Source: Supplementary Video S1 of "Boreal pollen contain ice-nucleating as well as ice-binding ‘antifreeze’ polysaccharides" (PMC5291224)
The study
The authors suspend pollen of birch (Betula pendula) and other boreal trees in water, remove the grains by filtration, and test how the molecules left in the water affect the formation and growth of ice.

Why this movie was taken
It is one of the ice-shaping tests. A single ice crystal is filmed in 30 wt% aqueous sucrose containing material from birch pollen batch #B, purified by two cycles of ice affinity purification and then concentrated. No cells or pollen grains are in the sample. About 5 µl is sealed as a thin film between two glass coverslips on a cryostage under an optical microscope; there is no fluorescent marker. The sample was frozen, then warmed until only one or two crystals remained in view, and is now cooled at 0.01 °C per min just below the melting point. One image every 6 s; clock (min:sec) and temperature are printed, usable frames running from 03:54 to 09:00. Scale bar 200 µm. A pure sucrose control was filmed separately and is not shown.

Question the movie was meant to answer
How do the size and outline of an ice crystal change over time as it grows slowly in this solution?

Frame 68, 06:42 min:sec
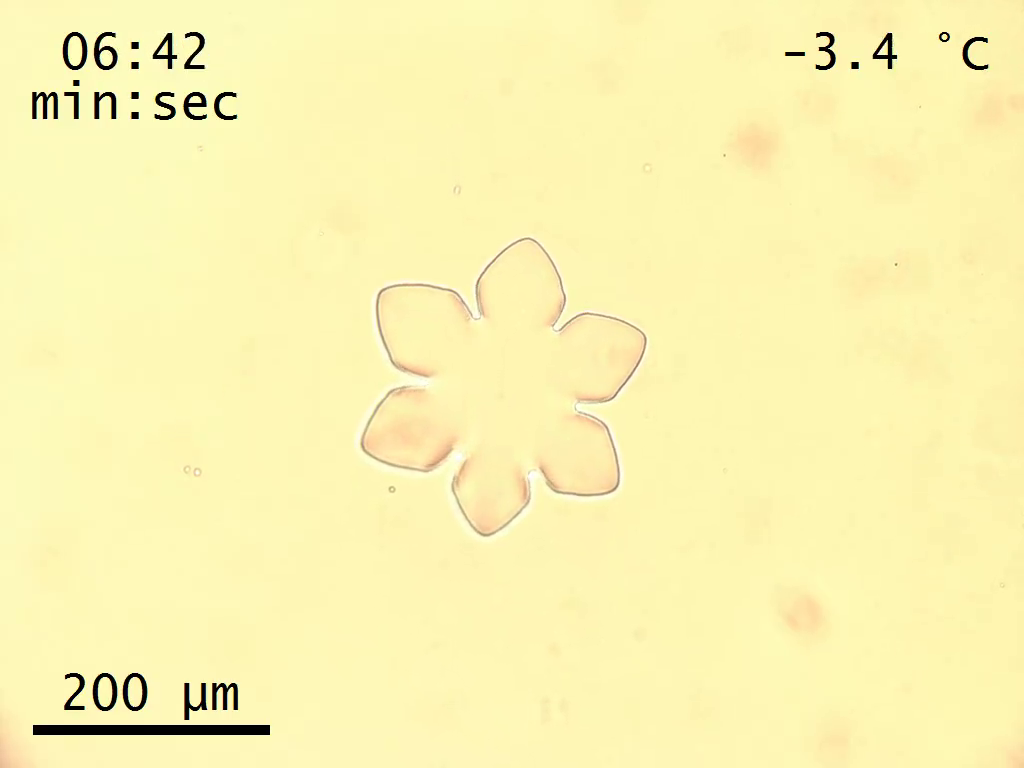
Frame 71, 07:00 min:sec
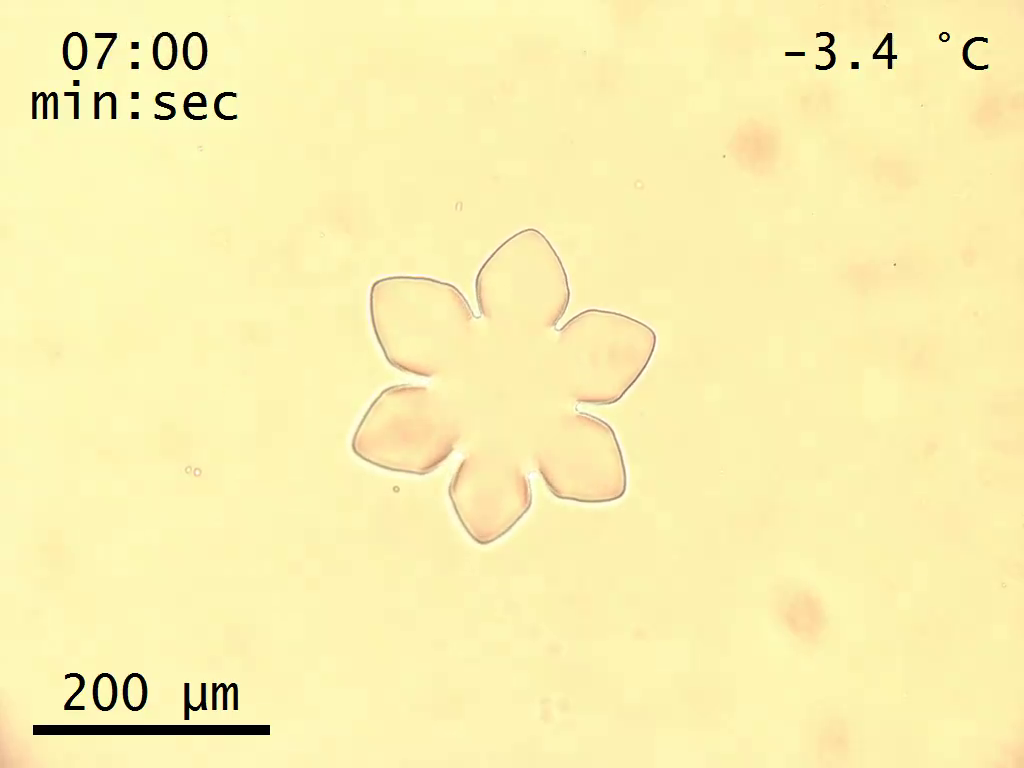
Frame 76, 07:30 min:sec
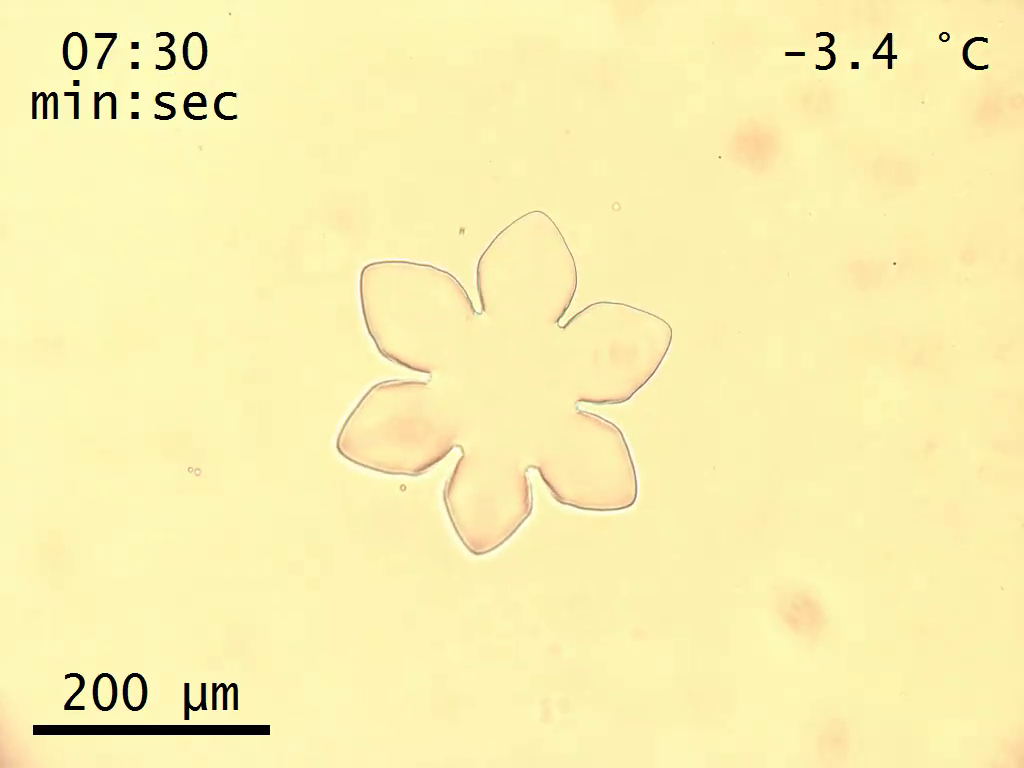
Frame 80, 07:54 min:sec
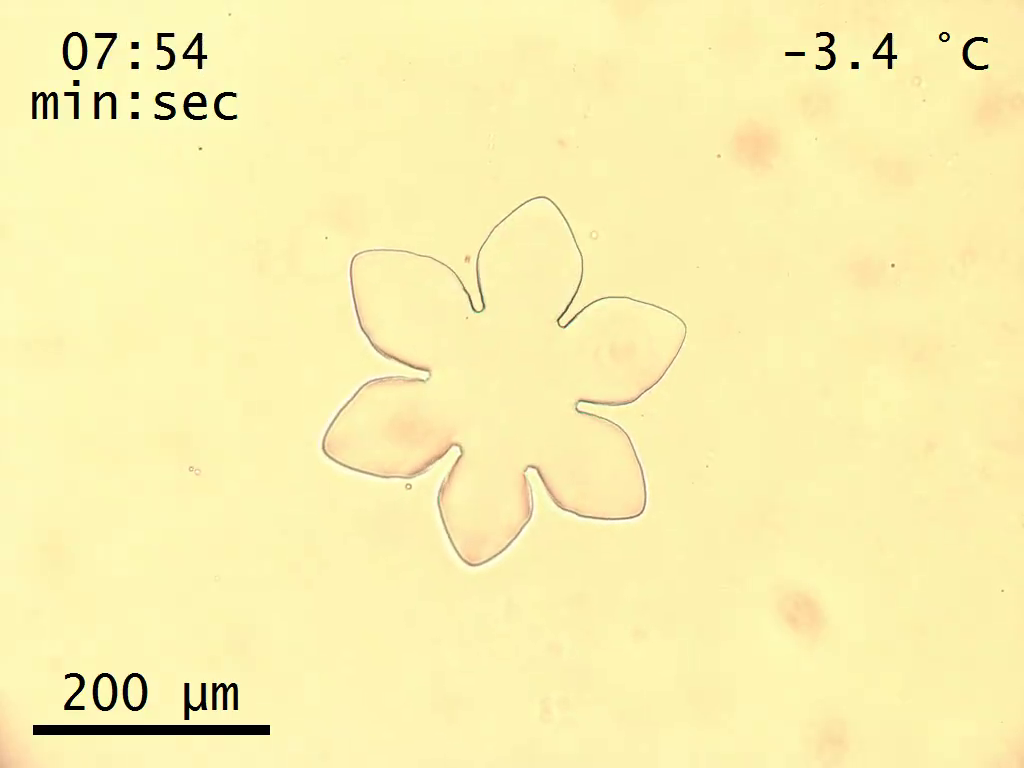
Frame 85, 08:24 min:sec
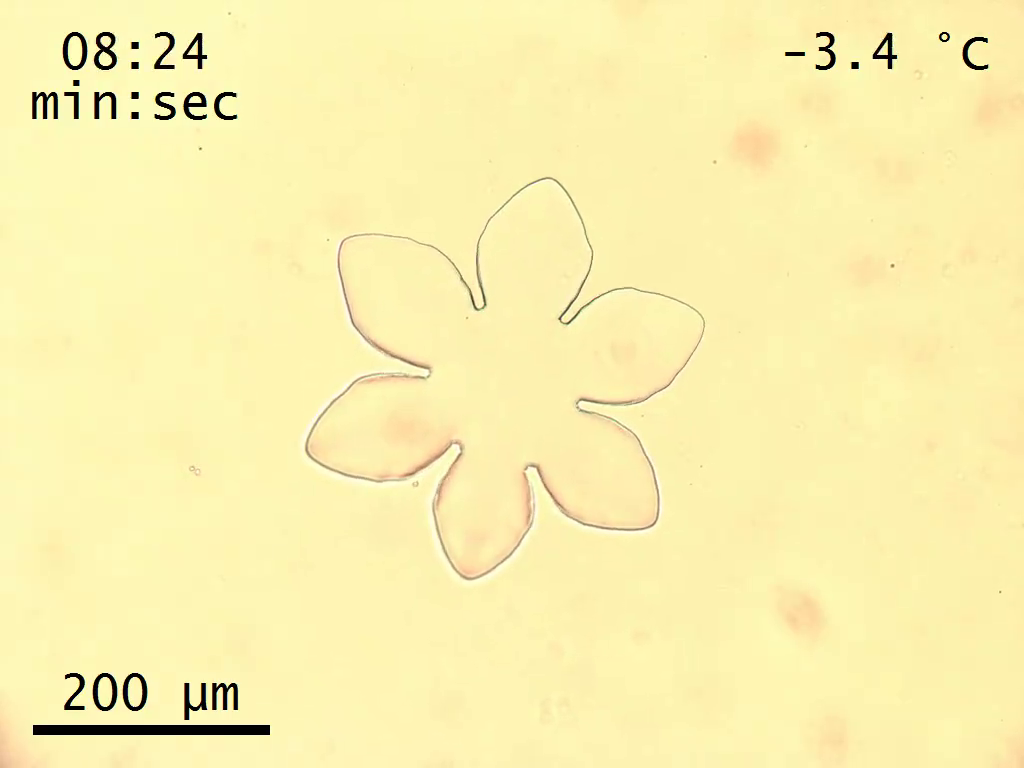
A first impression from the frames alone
Stalled pocket walls and fast lobe tips face equivalent crystal directions, so orientation alone cannot explain the stall. Seen: the inner pockets become slots with nearly parallel walls running radially between lobes, and these walls barely move while tips advance at about 0.4 to 0.55 µm/s. By sixfold geometry, a wall parallel to a line midway between two lobes has its normal along another lobe axis. My estimates at frame 91 agree: one slot lies about 19° from vertical and a lobe roughly 90° from it. Tip and slot wall therefore present about the same in-plane orientation of one crystal, yet one grows fast and the other is stalled. Inference: a simple face-selective binding model, with one growth rate per orientation, fails here. The stall needs local history or environment: trapped sucrose, or pollen molecules that accumulate on slow, old surfaces and cannot keep up with fast tips. This is an internal control that the notes did not use.

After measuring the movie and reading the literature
Sheltered ice-petal walls stall while matching tips grow
In one flower-shaped ice crystal, walls in the narrow slots between petals hardly move although petal tips facing equivalent crystal directions grow fast; ordinary lack of supply in sheltered places is enough to explain this, but the cause was not tested directly.

The limits come first. This is one crystal in one movie. Sucrose was not imaged, pollen molecules carry no label, and there is no sucrose-only movie, so what causes the stall cannot be tested here. What can be tested is whether the stall is real, whether crystal direction explains it, and whether simple shelter would be enough.

The stall is real. In 6 of 6 slots the two walls approach each other at no more than 0.03 µm/s per wall, a measure little affected by crystal drift, while 6 of 6 petal tips advance at 0.38-0.53 µm/s before drift correction. Slots lie midway between petals, and wall normals point within about 5-14 degrees of a petal axis. The walls were not always still: two clear slots narrowed from about 14 to 9-10 µm and then levelled off. Frames before 76 are too blurred in the slots for a firm measurement.

Direction alone fails. It explains 2-11% of speed differences across three intervals, although the same analysis recovers 77% in an artificial crystal driven by direction. The reader was right there, but the defeated model is not one expected for a lobed crystal growing from concentrated solution.

Shelter is enough. A diffusion field solved around the outline, with one scale factor, accounts for 81-90% of the speed differences, and 86-94% in each petal when scaled on the other five. Among surfaces within 10 degrees of a petal axis, the correlation is 0.95. Without drift correction it still accounts for 80 and 88% in the two later intervals.

Enough is not the same as proven. A plain curve of speed against distance from the centre fits equally well, and beyond it the diffusion prediction adds little (partial correlation 0.18-0.26). Shallow flanks grow about 20% slower than predicted, which leaves room for surface binding or slow attachment. I put screening as main cause at 75%.

The paper shows the flower and credits ice-binding molecules; I found no local growth analysis in the passages, Fig. 3 or other shaping figures viewed. Binding making the first hexagon and diffusion deepening it would fit the round control, but this is inference. Diffusion-controlled ice in sucrose leaving solute-rich grooves is known, as is Laplace modelling of ice shape in sublimation. What remains new is a measured example. Labelled pollen material and a speed-matched sucrose crystal would decide the rest.

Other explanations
1. Pollen molecules build up on slow walls and pin them (needs labelled material; not run). For: ice-binding material present; slot width levels off; shallow flanks about 20% short of the diffusive prediction. Against: deep walls need no extra stall; age and shelter are confounded; the shortfall is within scatter (SD about 0.065). Main cause 17%; contributor 35-40%.
2. One growth rate per face. Against: 2-11% of variance in three intervals, positive control 77%; at matched orientation speed spans about -0.02 to 0.49 µm/s. For a secondary role: adding orientation to flux raises explained variance by 1.6-1.9 points. Sole cause under 2%. This model is not expected for diffusion-limited lobed growth.
3. Hidden tilt of walls through the film (needs depth imaging; not run). Slot lines thicken with focus. It would weaken 'equivalent directions' in 3D, not the stall. About 25% that tilt is substantial.
4. Drift, focus or tracing artefact. Background shifts at most 0.45 px in frames 76-91; the crystal itself drifts 0.8-2.6 px per 36 s; the drift-free closing test still shows the stall in 6 of 6 slots. Under 2%.

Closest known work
NEAREST: PMC10266019 (opened in passages). Same: ice growing in sugar solutions including sucrose, diffusion-controlled instability, solute-rich liquid grooves between ice cells. Differs: directional freezing, no ice-binding molecule in the sugar systems, no comparison of walls and tips at matched orientation.
PMC6180084 (opened in passages): same Laplace calculation, with local ice speed set by local flux; differs: snowflake sublimation, which those authors contrast with growth.
PMC5338005 (opened in passages): edge growth of ice disks is diffusion-controlled; antifreeze glycoprotein changes shape and is enriched near the interface by rejection. Differs: heat diffusion in water, no slots.
PMC3481565 (opened in passages): labelled antifreeze proteins on particular ice planes; no slots.
PMC5291224 (source, opened in passages).
PMC4233703 (not opened, abstract only): time-dependent hysteresis of ice-binding proteins.
LEFT AS NEW: only the measurement, in one crystal with pollen material, that walls and tips of near-equivalent in-plane orientation differ at least about 12-fold in speed and that exposure is sufficient to account for it. Absence from print rests on limited keyword searches.

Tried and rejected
Gradient-threshold outline: rejected, it cut off slots and included halos. Watershed outline used from frame 76; some lower walls are poorly traced. Uncorrected speeds showed a direction-dependent offset; corrected by a drift fit that partly presupposes the stall, so a drift-free closing test was added. Orientation-only: rejected with positive control. Attempt to separate diffusion from mere distance: largely failed (quadratic radius fits as well; partial r 0.18-0.26; at radius below 100 µm r = 0.30 and 0.11, where speeds are near zero). Numerical sucrose control: not possible, two stills only. One script failed on a library argument and was rerun.

